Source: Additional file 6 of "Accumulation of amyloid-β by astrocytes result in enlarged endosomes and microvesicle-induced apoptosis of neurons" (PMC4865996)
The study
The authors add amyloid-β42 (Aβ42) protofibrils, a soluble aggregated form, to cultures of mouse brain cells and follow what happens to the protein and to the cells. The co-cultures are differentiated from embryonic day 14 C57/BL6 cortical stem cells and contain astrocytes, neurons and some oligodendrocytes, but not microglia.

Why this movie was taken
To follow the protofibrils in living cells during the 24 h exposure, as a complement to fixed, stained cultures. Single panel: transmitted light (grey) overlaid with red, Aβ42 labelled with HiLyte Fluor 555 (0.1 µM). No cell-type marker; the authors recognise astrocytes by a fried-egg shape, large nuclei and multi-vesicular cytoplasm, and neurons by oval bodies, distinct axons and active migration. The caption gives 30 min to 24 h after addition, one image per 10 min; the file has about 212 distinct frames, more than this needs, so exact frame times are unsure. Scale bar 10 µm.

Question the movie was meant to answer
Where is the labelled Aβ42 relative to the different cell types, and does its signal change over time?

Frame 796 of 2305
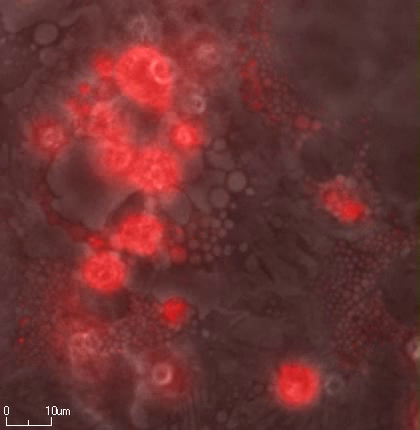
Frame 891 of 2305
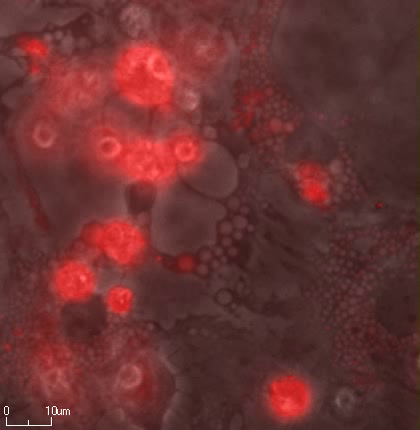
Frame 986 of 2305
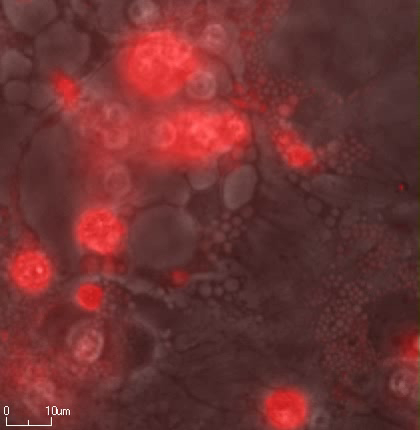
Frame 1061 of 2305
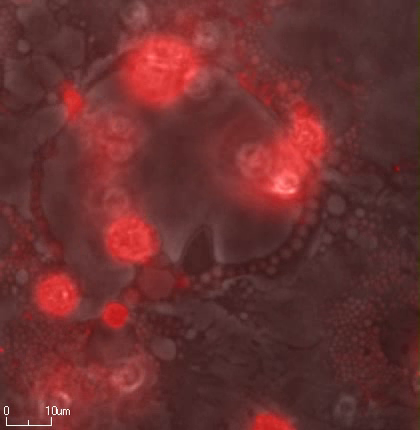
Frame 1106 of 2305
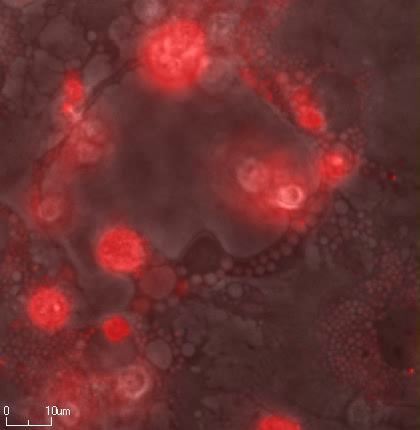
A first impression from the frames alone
A polygonal foam of vacuoles coarsens into one nearly unlabelled space about 60 µm wide. Seen: edge-to-edge, angular vacuoles (787) become fewer, rounder ones (796, 853), then two large lobed ones (891), an elongated one (919), partly separate lobes again (984), and one space with a dark wedge projecting into it (1050-1106). Falling number with rising size suggests coalescence. The study's other captions mention giant vacuoles of about 50 µm, so the structure is not new, but the route from foam, with an apparent temporary reversal, is worth quantifying. Inference: homotypic fusion of macropinosomes or swollen endolysosomes, perhaps through failed membrane retrieval (PIKfyve-type vacuolation is known to look similar).

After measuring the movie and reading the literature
Giant astrocyte vacuole by fusion, already in Fig. 6a
In one amyloid-loaded astrocyte, small fluid-filled bubbles merge and swell and then join a larger neighbouring bubble to make one space about 50 µm wide, an event the paper itself shows and describes.

Limits first. This is one cell in one movie, with no membrane marker, depth or control movie. My automatic area check agreed with hand tracing only at the start of the sequence (k34-k36), so later areas are hand-traced. An earlier foam at f613-661 faded without a giant vacuole on that side.

What is seen. Between file frames 773 and 1106 an Aβ42-loaded astrocyte goes from many small vacuoles to a single space about 56 by 45 µm. On the right of the deposits an angular foam (f789) becomes four larger vacuoles (163 µm² by hand, about 195 by watershed), then two touching ones (282; about 335), then one lobed vacuole. The dark partition between the pair fades over the same images. Drift, brightness and saturation do not explain this; focus softens slightly.

What needs correcting. The foam does not by itself make the giant space. A second smooth vacuole is already present on the left at f789 (142 µm²) and grows to about 600 µm² by f909. The final space is mainly this one, joined by the right-hand vacuole between about f957 and f1053, leaving a wedge of cytoplasm between the lobes. The 'temporary reversal' falls within one sampling step at that joining; fission, partial fusion and change of height cannot be separated.

Explanation. Two of two apparent joinings in this cell look like fusion, and the day-5 movie shows three vacuoles fusing with similar leftover spurs. The other movie shows none in the 24 of 48 images viewed. Enlargement must accompany fusion, by fluid entry or flattening. Macropinosome or PIKfyve-type origin, and dependence on Aβ42, are untested here. Overlap in depth and a gap between cells remain possible.

The source paper. This is the paper's own Fig. 6a: six of six panels match this field by eye, including the wedge at 42 h. The text says vacuoles swell, fuse into giants of about 50 µm and then shrink or collapse, and that controls had none; Fig. 6c offers Rab5 staining of fixed cells. The match gives 30 min per image and about 20-68 h for this file, so files 6 and 9 appear swapped. That is an inference; read with its caption, the movie would place giant vacuoles within the first day.

Literature. Fusion of macropinosomes into large vacuoles (PMC3118192) and lysosome coalescence on PIKfyve inhibition (PMC8610251) make the route ordinary. Only the two-vacuole route in one cell is unreported: low interest.

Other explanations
1. Vacuoles at different heights overlapping in projection: about 15% for the final joining. For: deposits overlap the outline, no z. Against: partition fades above the wedge; single outline at k42-k46.
2. Extracellular gap or retracting cell sheet: about 10% for the large space. For: size, no membrane marker, medium continuity untestable. Against: closed smooth outline rimmed by small vacuoles, later rounding and shrinkage, authors' asterisk on it.
3. Swelling of some vacuoles and loss of others without fusion: about 10%. For: the earlier foam did fade without a giant vacuole. Against: touching pair becomes one profile (k36-k37).
4. Macropinosome (methuosis-like) or failed fission (PIKfyve-type) origin: cannot tell; both give this look and no test is possible here.
5. Focus or drift artefact: under 5%, although slight defocus is present.
6. Light damage or culture age rather than Aβ42: untestable here; paper states none in controls, no control movie supplied.
(Percentages overlap: rivals 1-3 may apply to different steps.)

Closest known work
Nearest: PMC4865996 (source, opened): same cell, same event, same interpretation. Left as new: only the two-sided route and area trace in this one cell.
PMC3118192 (opened passages): MIPP in glioblastoma cells; macropinosomes fuse into large phase-lucent vacuoles in time-lapse. Same appearance and fusion; different trigger, tumour cells, Rab7/LAMP1-positive.
PMC8610251 (opened passages): PIKfyve inhibition makes lysosomes fewer and larger (coalescence). Same number/size logic; different organelle.
PMC5875007 (opened passages): same group, Aβ protofibrils in astrocytes with time-lapse of uptake; no passage on vacuoles or giant vacuoles returned.
PMC11542918 (abstract opening only): giant unilocular vacuole by a macropinocytosis-like process.
PMC10803372 (abstract opening only): endolysosomal fission and volume control through PIKfyve.

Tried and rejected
Automatic area check: usable at k34-k36 and for the smaller isolated profiles; it under-fills at k38-k39 and leaks at k37 and k40, so the later areas rest on hand tracing. Foam count: by eye only. Splice or drift: rejected. Lumen red: overlay display values only. k39-k40 as true fission, or as a measured area fall: not supported. PIKfyve or macropinosome origin and Aβ42 dependence: no test possible. Pixel registration to Fig. 6a: figure not available to the script; match is visual.

